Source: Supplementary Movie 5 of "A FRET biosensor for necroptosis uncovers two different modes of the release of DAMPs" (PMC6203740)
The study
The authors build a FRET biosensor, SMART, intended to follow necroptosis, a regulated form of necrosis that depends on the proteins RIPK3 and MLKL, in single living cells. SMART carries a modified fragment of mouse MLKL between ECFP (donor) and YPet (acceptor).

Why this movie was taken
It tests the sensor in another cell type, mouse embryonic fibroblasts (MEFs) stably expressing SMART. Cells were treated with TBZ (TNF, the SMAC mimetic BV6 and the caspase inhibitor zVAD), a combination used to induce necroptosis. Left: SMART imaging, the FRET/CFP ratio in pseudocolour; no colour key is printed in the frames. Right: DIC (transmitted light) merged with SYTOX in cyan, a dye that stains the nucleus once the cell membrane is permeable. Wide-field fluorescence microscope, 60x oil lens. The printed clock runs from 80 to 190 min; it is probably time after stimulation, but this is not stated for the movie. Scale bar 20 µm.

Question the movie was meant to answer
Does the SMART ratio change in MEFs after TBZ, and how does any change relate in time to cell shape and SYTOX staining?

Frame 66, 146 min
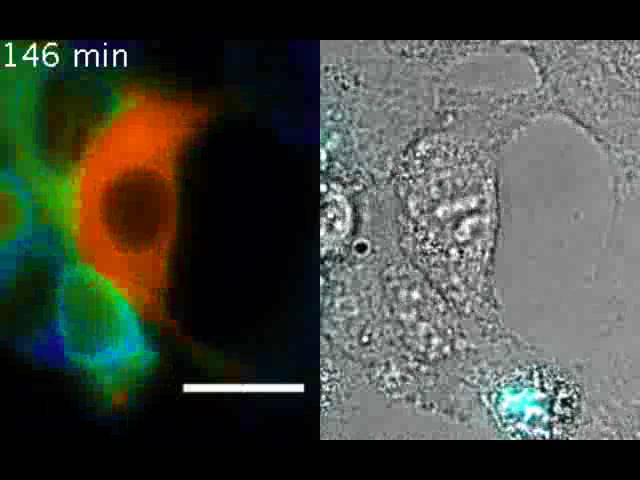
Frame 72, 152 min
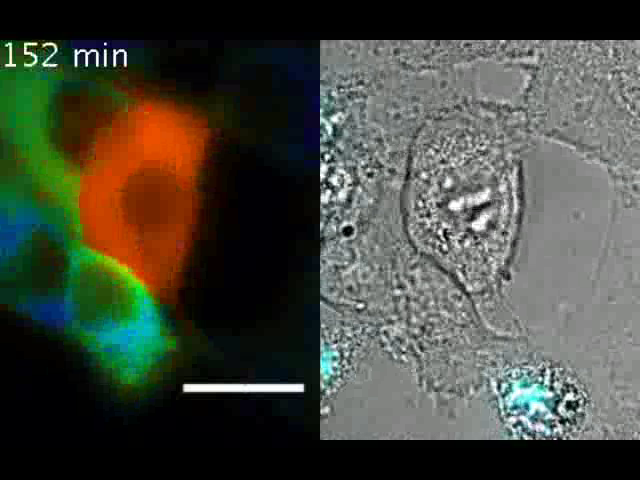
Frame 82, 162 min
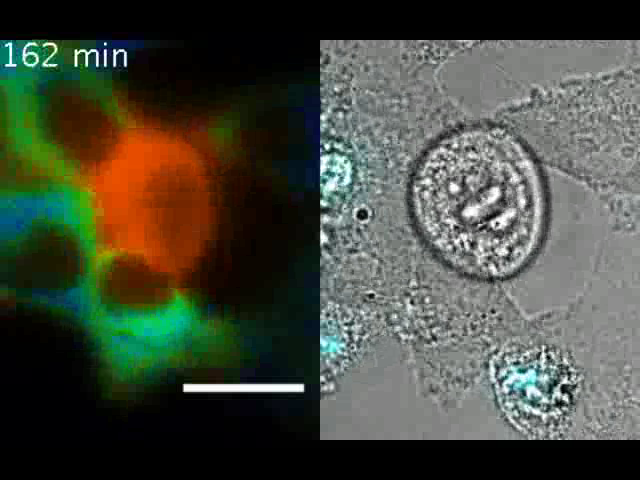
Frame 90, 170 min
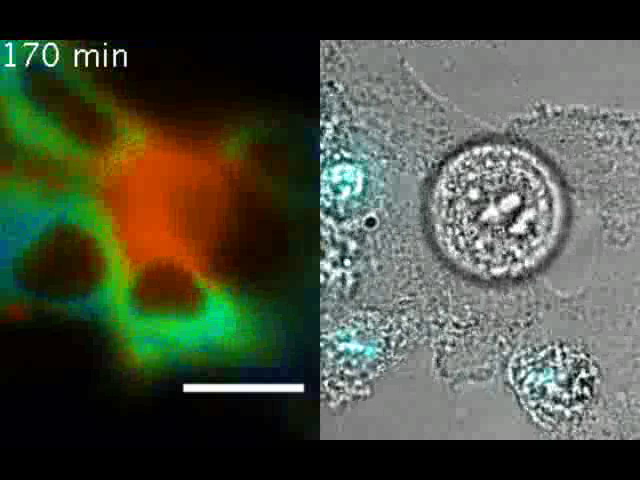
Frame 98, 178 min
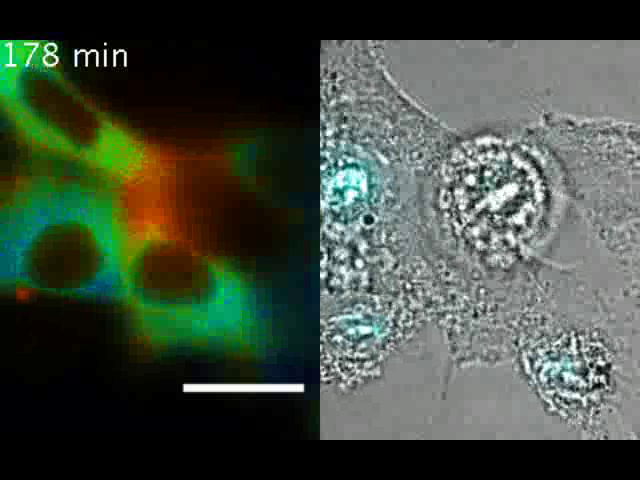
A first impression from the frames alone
The nuclear or central SMART ratio appears to lead the cytoplasm in two cells approaching death. At 186-190 min the rounding upper neighbour has a nuclear region that reads clearly higher in ratio than the surrounding cytoplasm, and it is much less dim relative to the cytoplasm than while the cell was spread. The small field-edge cell at 146 min shows a similar pattern, a higher-ratio core inside a lower-ratio rim, shortly before losing its signal. The notes dismissed this cell's ratio as unreadable and did not describe the nuclear lead in the neighbour. From other work, RIPK3 and MLKL can enter the nucleus during necroptosis. A guess is that converted sensor, or the event that converts it, appears in the nucleus early. Low-signal ratio bias and out-of-focus light are strong alternatives, because resting nuclei in this movie already read high when dim.

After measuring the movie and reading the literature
Nuclei read high throughout, with no consistent lead
The nucleus does show a higher sensor ratio than the cytoplasm in the dying cells, but it did so before conversion and in every non-necroptotic cell measured, and it did not change consistently before the cytoplasm, so this is a standing offset of unknown cause and not evidence for an early nuclear event.

First, what cannot be tested: raw ECFP and FRET images and a linked non-responsive sensor are not available, so the cause of the nuclear excess stays open. What can be tested is whether it is early and whether it belongs to necroptosis. It fails both tests.

The pattern itself is there. In the rounding upper neighbour the nucleus reads higher than the cytoplasm at 186-190 min (hue 39 against 76 at 190 min; lower is higher ratio) and grows brighter relative to it. The edge cell at 146 min has a high-ratio core (62 against 136-169), but frames are paired copies, so that is one image.

The nucleus was already redder before conversion in 5 of 5 converting cells that could be followed: three in this movie, one L929 and one aMoC1. In the upper neighbour the gap falls during rounding, from 57-70 degrees to 38. The nucleus was also redder in 3 of 3 non-necroptotic cells, two protected by a RIPK3 inhibitor and one apoptotic. Published panels agree: red nuclei in apoptotic aMoC1 cells with the inhibitor, and in MEFs carrying the inactive MLKL L280P for 150-450 min.

Nor does the nucleus change first consistently. The cytoplasm moves first in 2 of 5 cells (second neighbour; aMoC1). There is no order in 2 of 5 (upper neighbour; L929). The nucleus is slightly earlier in 1 of 5, the focal cell, at very low brightness. That one cell speaks against my reading and is the reason for leaving a 5% chance. An apparent lead in normalised L929 curves arises because the nucleus starts nearer the colour ceiling.

The cause is unsettled. Dim-signal bias is supported in one aMoC1 cell, whose thin lamella reddens as it dims, and in one focal MEF frame. It is not reproduced at two earlier focal frames or around the L929, inhibited and apoptotic cells, in boxes that include haze, and bright nuclei still read high. Autofluorescence, out-of-focus light or a resting difference in sensor state remain possible.

An early nuclear step in necroptosis is biologically plausible; nuclear RIPK3 and phospho-MLKL are published. This movie does not show one. The useful remainder is a caution: SMART nuclei and cytoplasm should not be compared on this display without raw channels and a non-responsive control.

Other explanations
1. Early sensor conversion in the nucleus, as proposed (about 5%). For: published nuclear RIPK3/MLKL activity; the focal nucleus drifts red slightly before its cytoplasm. Against: offset in 3 of 3 non-necroptotic cells; cytoplasm first in 2 of 5 converting cells and no order in 2 of 5.
2. Dim-signal or background bias as the main cause of the offset (about 35%): evidence both ways, see above.
3. A resting optical or chemical difference: cytoplasmic autofluorescence in the ECFP channel, out-of-focus light, or a different sensor state in the nucleus (about 45% together). For: offset persists in bright nuclei. None tested separately.
4. Haze from converted neighbours: a contributor beside the orange focal cell, where nuclei redden on the facing side. Cannot explain inhibited cells in Movie 2.
5. Sensor entering through a leaky envelope, brightening the nucleus: possible for the V rise, untested; rounding and defocus would do the same. It does not predict a lead.
6. Colour ceiling: a nucleus that starts nearer red saturates first and mimics an early half-time (Movie 1 t50 30.9 against 32.7 frames).

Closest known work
PMC6203740 (source, opened): same offset visible in Figs. 3, 5e and Supplementary Fig. 4; not discussed.
PMC6123744 (opened), nearest for the proposed biology: RIPK3 and MLKL shuttle through the nucleus and nuclear phospho-MLKL is found in TNF-induced necroptosis. Differs: fractions and confocal images, no SMART ratio.
PMC8418531 (opened), nearest for one possible artefact: low-signal ratio errors at cell edges, with an inert Cerulean/YPet pair. Differs: edges, not nuclei; its mechanism is not established here.
PMC9722793 and PMC6551708 (passages opened): later SMART work by the group; no nuclear SMART timing found in the passages read.
Left as new: only that the SMART display has an undiscussed nuclear offset, a caution and not a finding about necroptosis.

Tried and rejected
Automatic nuclear segmentation leaked in nearly every frame; discs used instead. Normalised timing in Movie 1 gave an apparent nuclear lead (t20 21.4 against 28.4 frames, t50 30.9 against 32.7); rejected because the curves are clipped at one ceiling and the nuclear baseline is noisy (sd 8), and absolute drops gave no consistent order. Dim-signal bias as a general cause was tested in more cells and mostly not reproduced, so I withdrew it as the committed cause. Movie 1 neighbour discs drift off target after about frame 28 and were not used. Movie 4 was not measured.

